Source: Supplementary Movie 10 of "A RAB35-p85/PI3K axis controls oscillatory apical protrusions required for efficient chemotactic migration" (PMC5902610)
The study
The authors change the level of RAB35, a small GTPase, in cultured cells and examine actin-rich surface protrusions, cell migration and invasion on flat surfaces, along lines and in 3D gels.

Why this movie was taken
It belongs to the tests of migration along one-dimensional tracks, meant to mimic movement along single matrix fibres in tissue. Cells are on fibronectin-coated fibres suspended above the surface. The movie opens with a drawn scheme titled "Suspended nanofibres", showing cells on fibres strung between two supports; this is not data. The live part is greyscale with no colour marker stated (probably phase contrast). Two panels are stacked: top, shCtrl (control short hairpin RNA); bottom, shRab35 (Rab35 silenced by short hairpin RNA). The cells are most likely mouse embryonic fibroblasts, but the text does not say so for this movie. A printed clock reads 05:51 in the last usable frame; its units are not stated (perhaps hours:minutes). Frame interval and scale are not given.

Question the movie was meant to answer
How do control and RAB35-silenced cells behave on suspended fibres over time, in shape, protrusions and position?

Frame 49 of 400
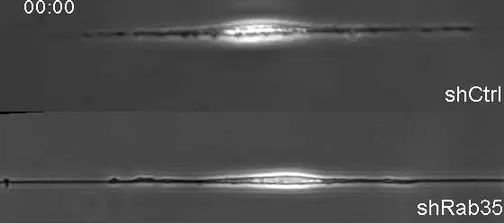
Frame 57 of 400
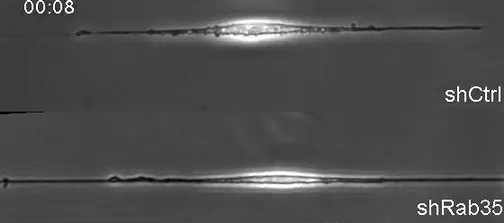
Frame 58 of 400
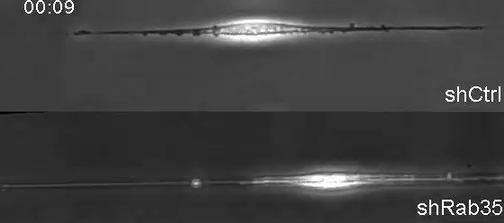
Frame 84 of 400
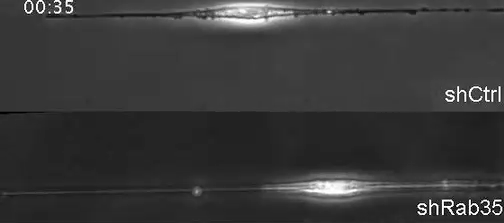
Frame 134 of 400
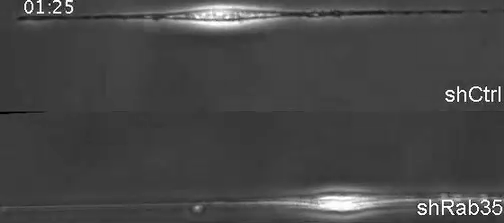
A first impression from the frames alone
The control rear tip ends about where it began while its body travels more than two body lengths: nuclear translocation inside a lengthening cell, not proven whole-cell migration. Seen: the dark trailing process ends just inside the field edge at 00:00, fluctuates around or beyond that edge, and ends at nearly the same place at 05:39-05:51. Over the same time the body glides from mid-field to the opposite edge, so the trailing process roughly doubles in length. Rear detachment in steps would shorten it. The notes treat each rear fluctuation separately and do not link first and last positions. Inference: adhesions at one rear site may last the whole recording while the nucleus moves along the process, as in nucleokinesis of neurons. Because the front is hidden after about 01:54, the data cannot separate migration from elongation plus nuclear movement. This changes what 'persistent migration' means for the control.

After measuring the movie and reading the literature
Crawling cell on a fibre leaves long tail
In one control fibroblast on a suspended fibre, the body crosses the field while the tail end is last seen about where it was first seen, so the visible tail grows about 2.5-fold; the tail end moved in between, and the film cannot show whether the cell front kept advancing after it left the picture.

What cannot be tested comes first. The film has no membrane, nuclear or adhesion marker, the front leaves the field after about frame 160, and stage drift along the fibre cannot be fixed. Pinning and nuclear movement are therefore inferences.

What is seen, in one control cell, is a real lengthening. The trailing edge of the bright body moves 269 px, whereas the visible rear tip is at 470-471 px at the start and 475-479 px at the end. The stretch between them grows about 2.5-fold.

Equal end positions do not mean a fixed rear. In the first half hour the tip extends away from the direction of travel to the field edge. It stays at or beyond the edge, or under the label, until about frame 380, and is seen inside the field only in the last 17 minutes, with a soft end. One rear adhesion lasting the recording is not supported.

Is this migration or sliding within the cell? In raw coordinates the front tip advances 73 px and the body 44 px from frame 52 to 156, and the body ends beyond where the front began. That favours crawling. A correction by a bright speck on the strand speaks partly against it. Relative to the speck, the cell first spreads in both directions with its body still; from frame 100 to 156 the front hardly moves (-300 to -303 px) while the body starts (-47 to -66), and the body's trailing edge ends at -256, short of that front. Whether the speck marks substrate or cell is unknown. I keep crawling with a lagging rear at about 70% and give spreading followed by body sliding about 20%.

The distal strand is probably cell material, since its darkness fluctuates to the tip, but a remnant or a neighbour's process is not excluded: a dark segment enters from the right at frames 234-246.

In Movie 11, one of one control cell on a printed line first moves rear (14 to 195 px), body edge (31 to 201) and front (144 to 281) together by 2:15. The rear re-extends briefly, and later creeps 231 to 256 px while the body edge moves 303 to 399, again with the front at the field edge. Figure 6a shows this tail without comment.

Separate rear and front dynamics, including backs moving against fronts, are known for one-dimensional migration, as is slingshot rear retraction on suspended fibres. What remains is a caution from one cell: body tracking alone does not measure rear advance.

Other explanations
(a) Spreading in both directions, then nucleus and body sliding within the elongated cell (nucleokinesis-like), about 20%. For: speck-relative positions above. Against: frame coordinates; the body front half would end about 20 px past the f156 front (inferred from a 70 px width), so some front advance is still needed; nucleus not labelled. (b) The distal strand is a shed remnant, another cell's process or bare fibre, about 10%. For: bare fibre is dark in the shRab35 panel; at f234-246 a dark segment spreads in from the right edge and closes a thin gap. Against: fluctuating material to the tip; fibre beyond the control tip is faint. (c) As a separate mechanism, one rear adhesion site lasting the recording: under 5% as stated, since the tip moved out at least 30 px and was unseen or edge-limited for about 5 h; not tested, no adhesion marker. (d) Stage drift sets the exact match of end points: possible; it alters the match, not the lengthening.

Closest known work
Nearest opened: PMC11062138, review of 1D migration. Same: front, nucleus and back are tracked as separate coordinates; the back can move opposite to the front; the back oscillates while the front moves steadily; it cites Doyle 2009 for little effect of inefficient tail retraction on protrusion. Differs: lanes, its own examples MDA-MB-231. Left as new: only a single MEF example on a suspended fibre with net rear advance absent over about 6 h. PMC9982589 (opened): single suspended fibres, stick-slip with slingshot rear retraction; nucleus and body move together in wild type, uncoupled without IRSp53. PMC6863396 (opened): rear-retraction defects elongate cells in 3D matrix; MEFs there slow and elongated on average. PMC3522601 (opened): Schwann soma translocation with gradual trailing-process retraction. PMC4361054 (opened): fibroblasts on fibres. PMC4639859 and PMC2654121, ids recalled for Guetta-Terrier 2015 and Doyle 2009, were not in the open collection and not read.

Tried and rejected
Raw minimum kymograph: confounded by text and vertical drift; replaced by a fibre-following one. Background texture for horizontal drift: compression and illumination blocks, no usable shift. Bright speck as substrate landmark: unproven, and its identity before about f70 is less certain, so both coordinate frames are reported. Low-threshold tip failed on text and noise; median profiles used. First Movie 11 extents were contaminated by static marks; replaced by background-subtracted tracking. Late body centroid is clipped by the field edge, so the trailing body edge was used.

